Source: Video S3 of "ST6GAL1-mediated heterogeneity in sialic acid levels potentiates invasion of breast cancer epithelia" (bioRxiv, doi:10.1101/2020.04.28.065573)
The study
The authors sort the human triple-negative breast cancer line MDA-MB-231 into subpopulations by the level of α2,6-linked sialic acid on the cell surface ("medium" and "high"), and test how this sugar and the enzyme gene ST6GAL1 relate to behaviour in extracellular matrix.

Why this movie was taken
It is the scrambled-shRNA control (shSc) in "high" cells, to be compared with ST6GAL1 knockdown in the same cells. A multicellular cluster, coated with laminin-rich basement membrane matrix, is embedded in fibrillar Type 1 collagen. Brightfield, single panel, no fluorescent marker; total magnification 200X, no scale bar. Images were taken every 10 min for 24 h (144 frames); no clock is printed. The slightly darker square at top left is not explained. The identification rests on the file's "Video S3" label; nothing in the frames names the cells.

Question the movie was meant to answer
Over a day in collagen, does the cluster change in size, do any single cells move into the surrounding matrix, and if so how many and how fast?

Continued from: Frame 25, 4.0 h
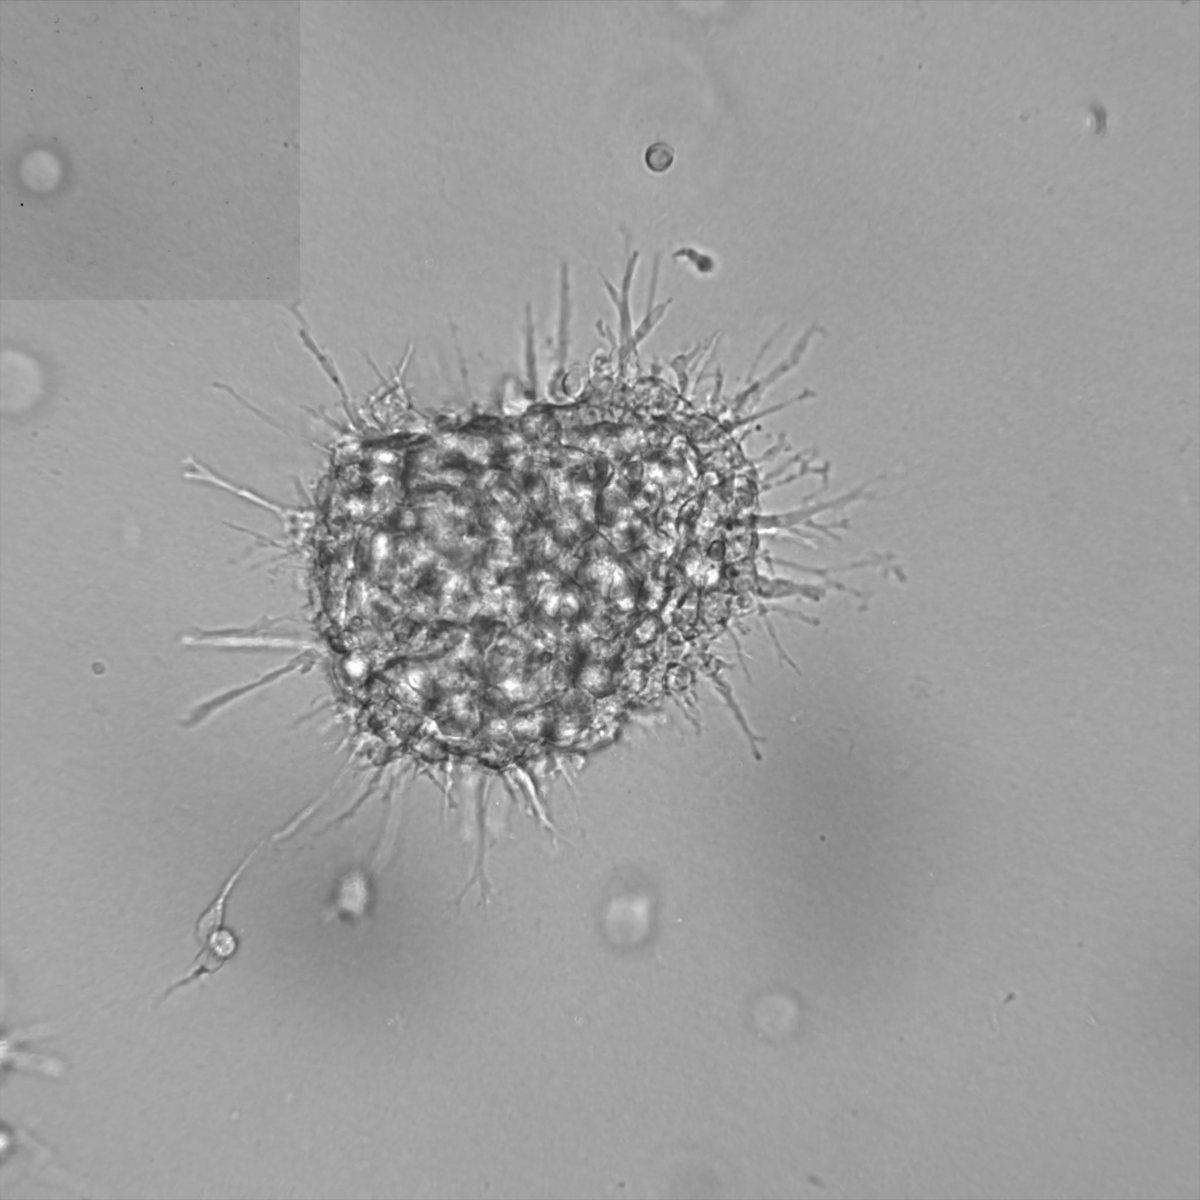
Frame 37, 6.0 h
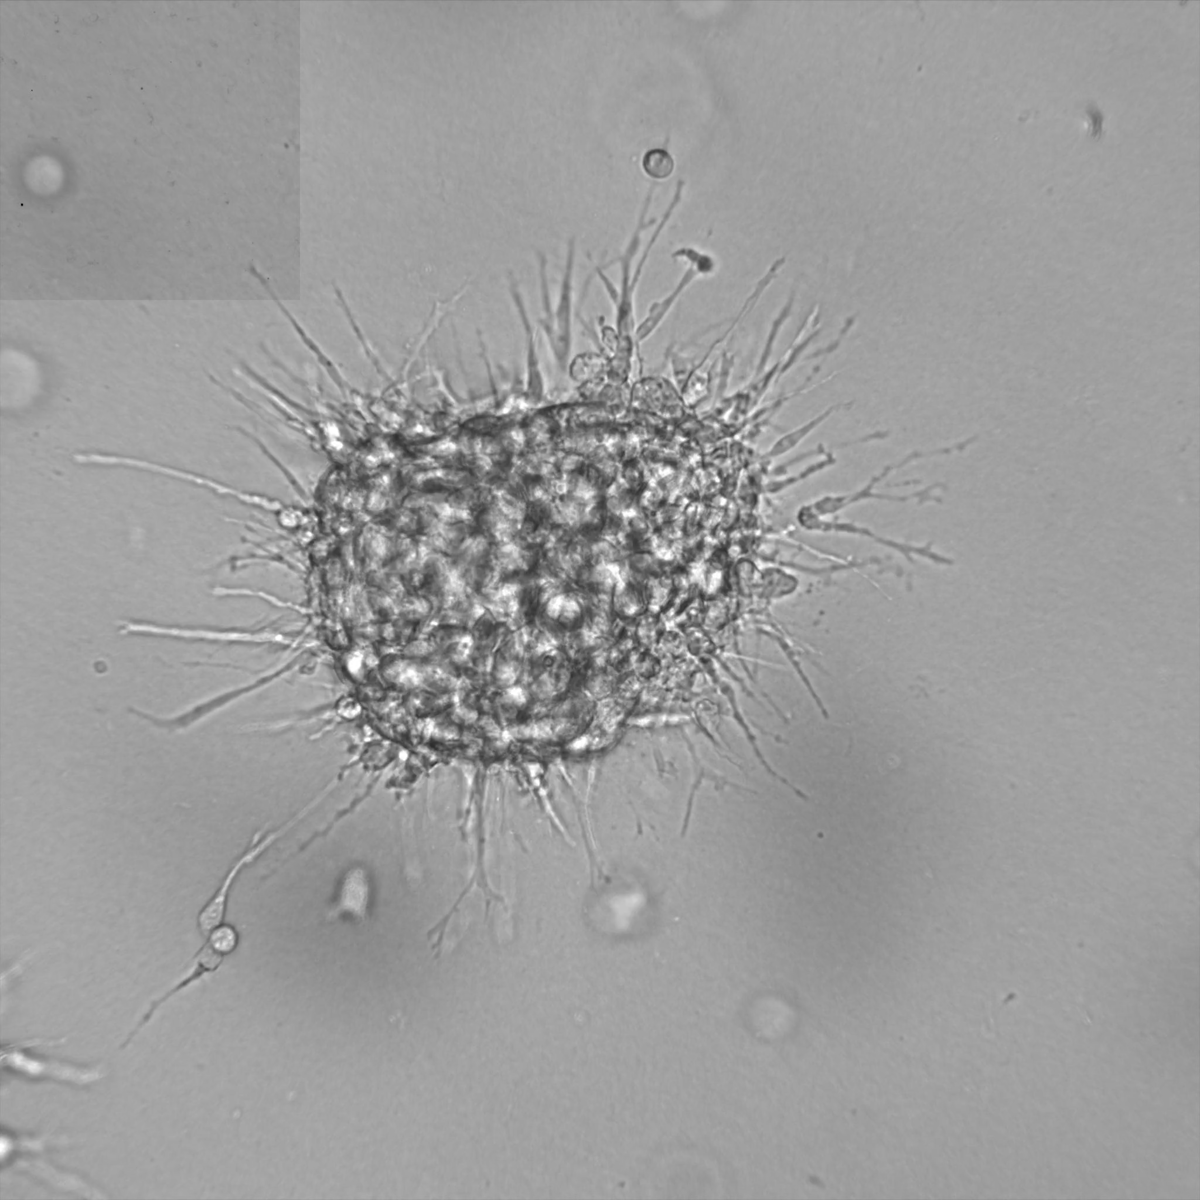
The cluster now seems to be passing from reaching into collagen to moving cell bodies: on the right margin, a narrow body heading a forked, branching set of processes has emerged about one cell diameter beyond the border, mostly in the last half hour. It may still be tethered by a thin tail, so this is a probable first departure, not a confirmed one. Its forward arms probably grip fibres while actomyosin pulls the body and rear along. Just below it, an oval body protrudes but still touches the cluster, and swollen cells bulge from the upper margin.

Elsewhere, protrusions kept lengthening: one left process added about four cell diameters while its base stayed at the margin. The compact body's width barely changed, so little of this is growth.

Particles on every side moved a little farther inward, but more slowly than before 4 h, so the cells' pull on the gel is approaching a balance with its resistance. In the isolated group, the lower cell's process lengthened away from the cluster, while its body barely advanced.

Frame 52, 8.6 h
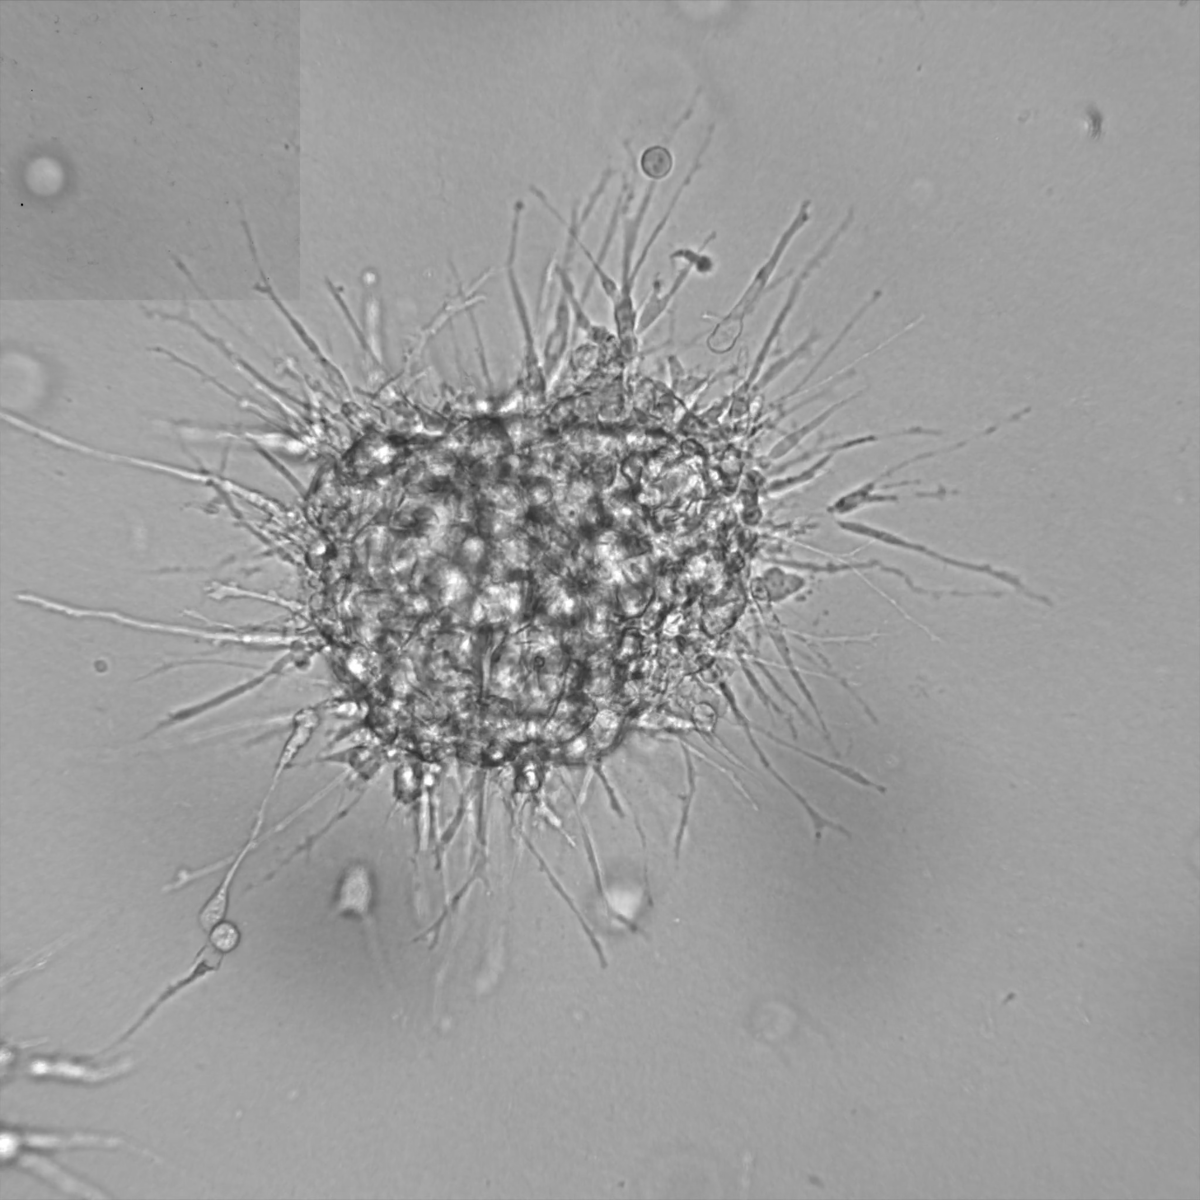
Cells are now beginning to leave, slowly. On the right margin, the probable first leader's rear moved outward by about one cell diameter in 2.6 h, while its forward tips gained roughly three, so front extension outpaces rear retraction. No tail is clear, making departure more likely; its two arms now look separate at the base, so this may be two spindle cells rather than the one I described.

A second probable leaver appeared on the upper right after about 7.4 h, a slender body with a rounded, pale rear clear of the border. Actomyosin contraction probably squeezes such rears forward.

Most edge cells still only extend processes, the longest now reaching the edge of the field, and the oval body on the right has stalled. The upper process of the isolated group now meets a widened, cell-like end at the lower left margin, either its own tip or an emerging cluster cell.

The compact body is little wider. Gel particles have almost stopped moving inward but have not sprung back, so the gel drawn in over the first six hours stays drawn in. Steady traction would do this, and so would lasting rearrangement of the collagen.

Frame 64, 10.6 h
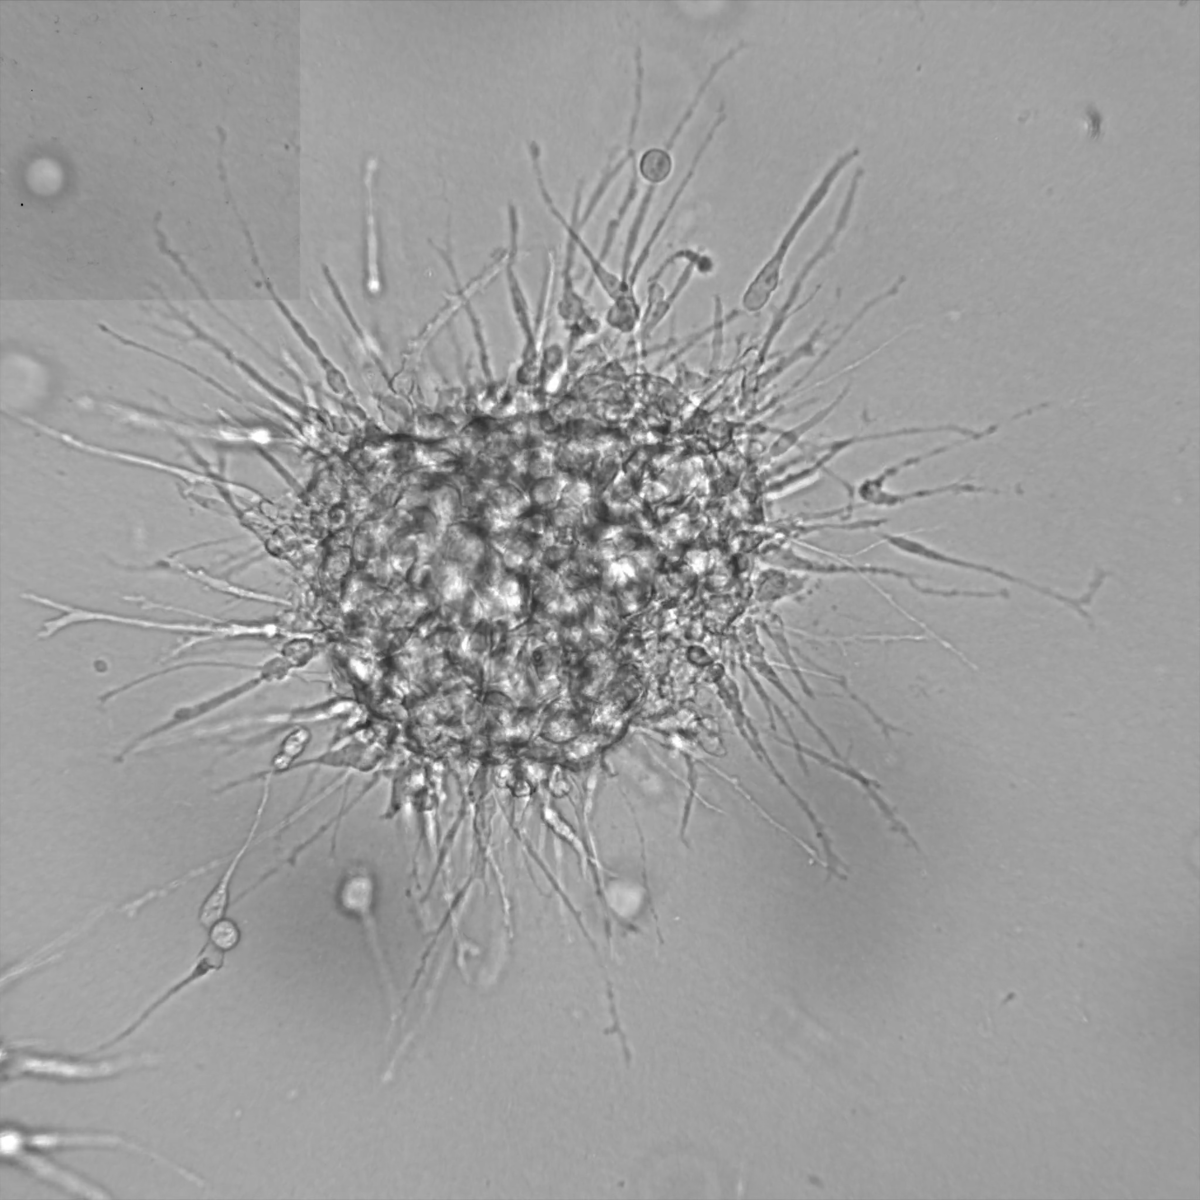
Escape has become clearer and faster: leading cells now carry their rears along instead of only lengthening ahead. The upper right leaver moved as a unit, its rounded rear advancing about two cell diameters in two hours and its front slightly more. Its trailing bulge probably holds the nucleus, pushed or pulled forward by actomyosin while the leading process grips collagen. On the right margin, the rears of the two arms have drawn apart while each advanced one to two diameters, so they are two spindle cells, not one branched cell.

More bodies are following. A slightly defocused spindle now stands clear above the upper left margin, and several rounded bodies sit at the bases of long processes along the upper border, possibly still tethered. The widened body at the lower left shifted outward along the thread to the isolated group, which favours an emerging cluster cell, though a reshaping tip remains possible.

The cluster's left-to-right width barely changed, but the bodies gathering on its upper and lower margins are making the dense mass taller. The gel holds its inward-shifted position with little new movement, so these cells now move through collagen that has already been drawn in.

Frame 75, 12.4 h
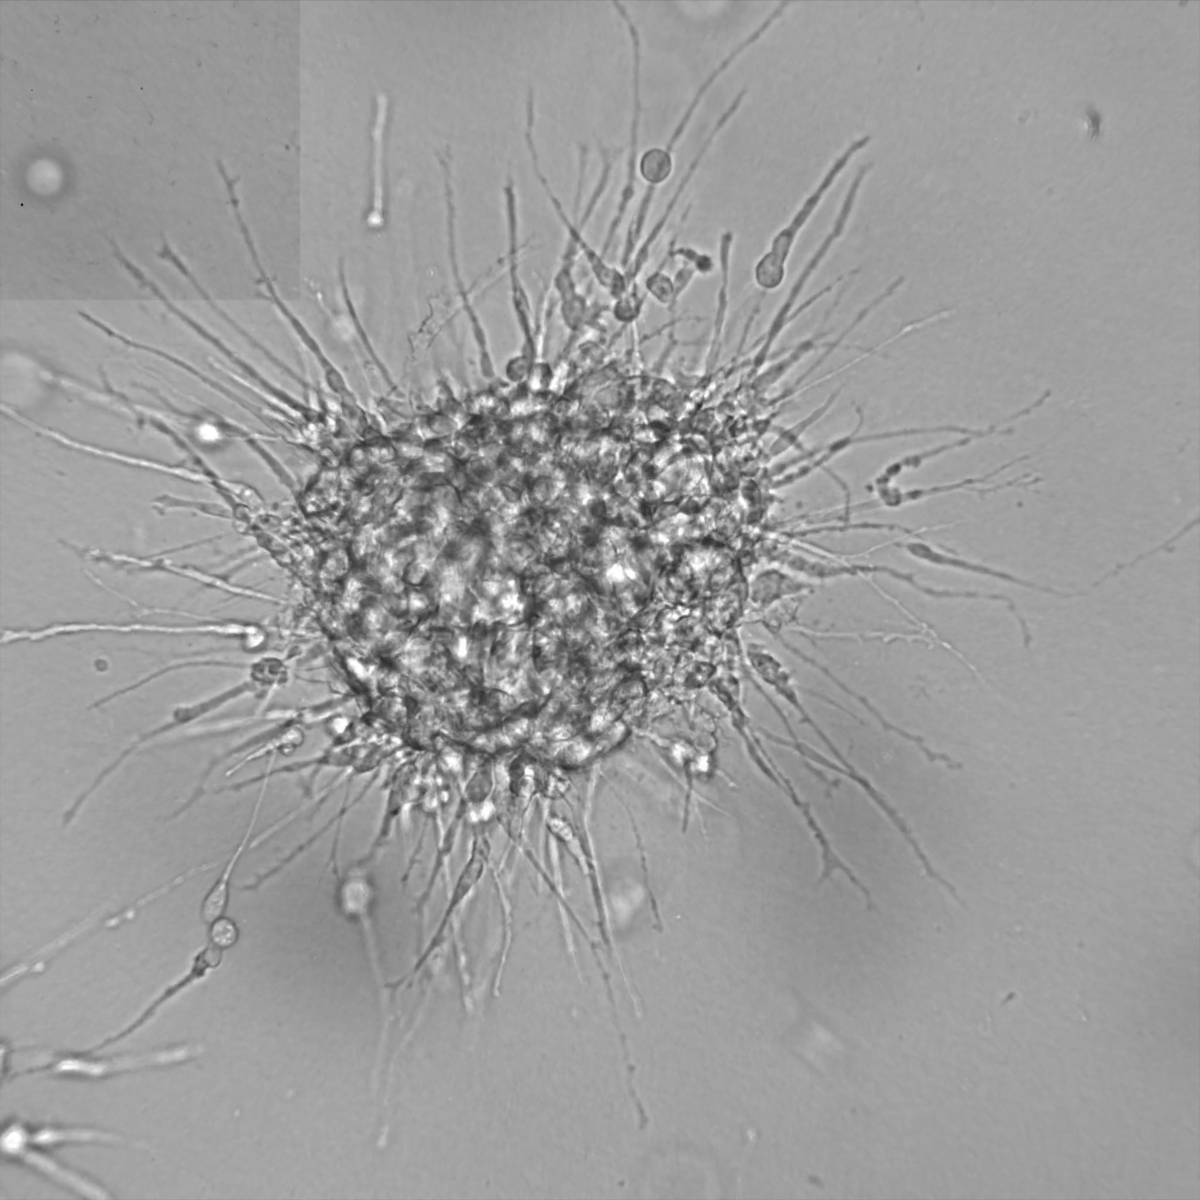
Invasion is spreading to more sites, but the escaping cells advance unevenly. The spindle beyond the upper left margin moved outward as a unit by two to three cell diameters in 1.8 h, and a bright, slightly defocused body on the left went about two. The upper right leaver slowed to about half a diameter, its rounded rear now joined to the front by a narrow neck. Its nucleus may be waiting at a tight pore, though weaker contraction would also fit.

On the right, the lower spindle lost its forked end and extended one long front process to the edge of the field, while its rear advanced little more than half a diameter. It probably stabilized one branch and withdrew the other.

More bodies emerge at the left and lower right margins, whereas those along the upper border mostly stall as their processes lengthen. The lower left body shifted slightly back and grew a side process, weakening my case for emergence. The dense mass is now about a third taller than in the first hours, because cell bodies crowd its upper and lower margins, while its left-to-right width and nearby debris barely changed.

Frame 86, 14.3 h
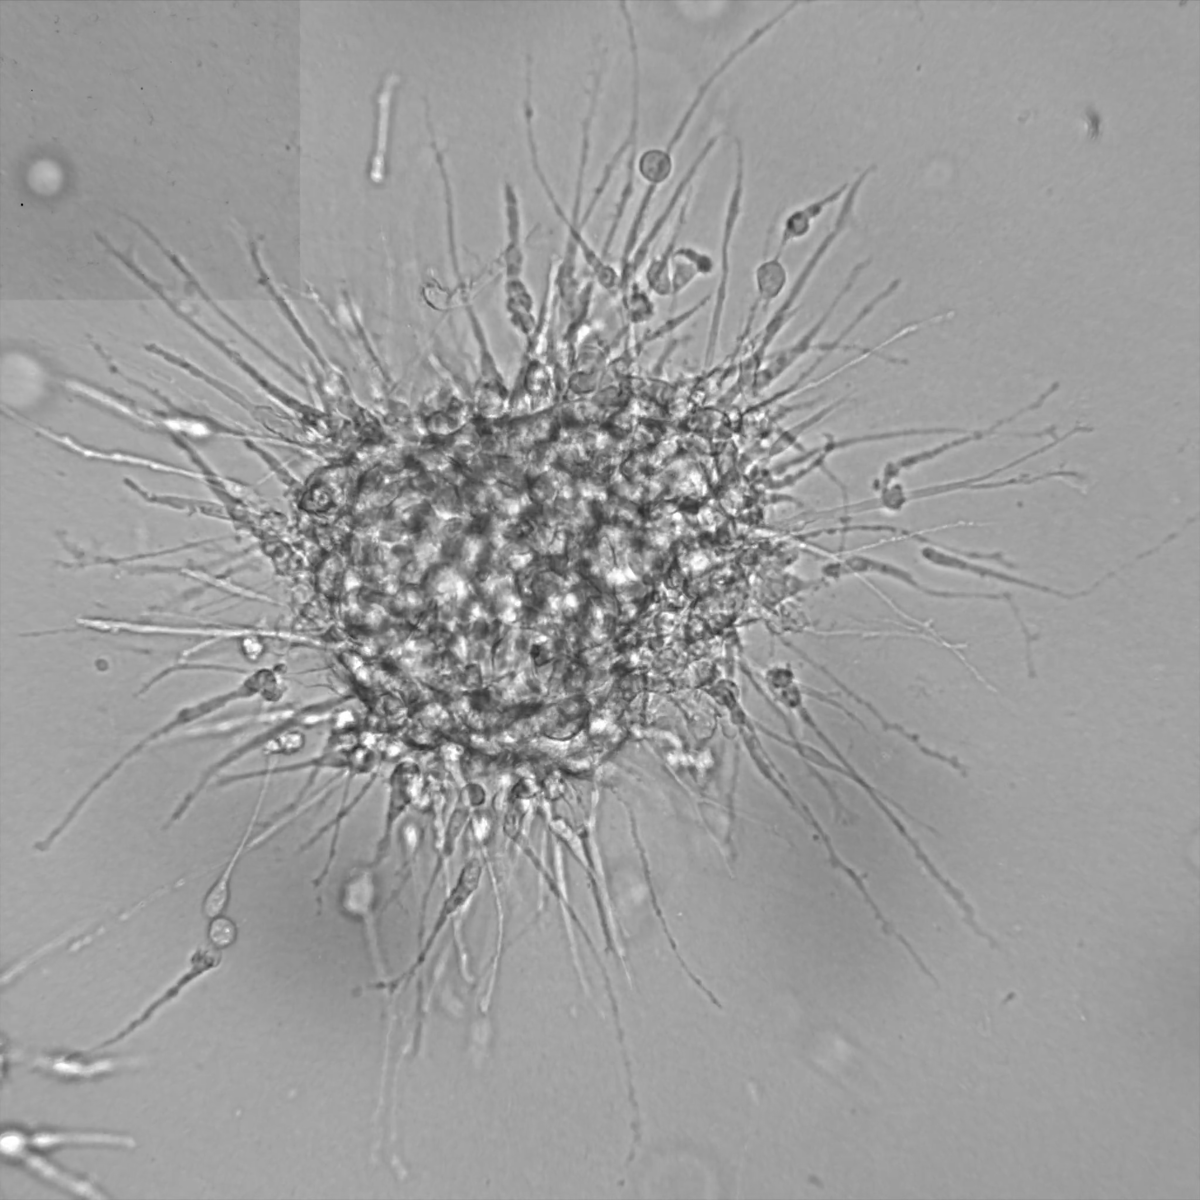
Invading cells apparently keep proliferating: the upper right leaver probably divided in the collagen. It drew in its front and swelled into a compact oval by 13.1 h, elongated and pinched over the next half hour while blebbing strongly, then resolved into two bodies now about two diameters apart on the old track, joined by a thin strand. Rounding followed by a pair fits mitosis, with the daughters reusing the path, although the outer body looks smaller, chromosomes are not resolved, and a second cell or fragmentation remains possible. I suggested its nucleus was waiting at a tight pore; preparation for division now seems likelier.

More bodies leave. One on the upper border, which I had called mostly stalled, moved about two diameters clear, and another spindle emerged on the right. The upper left spindle's rear advanced over one diameter while its front gained less, shortening the cell, as rear contraction would do. A long left process drew in its tip by about three diameters from about 13.6 h on, probably as adhesions released. The right-hand leaders slowed, and cluster width barely changed.

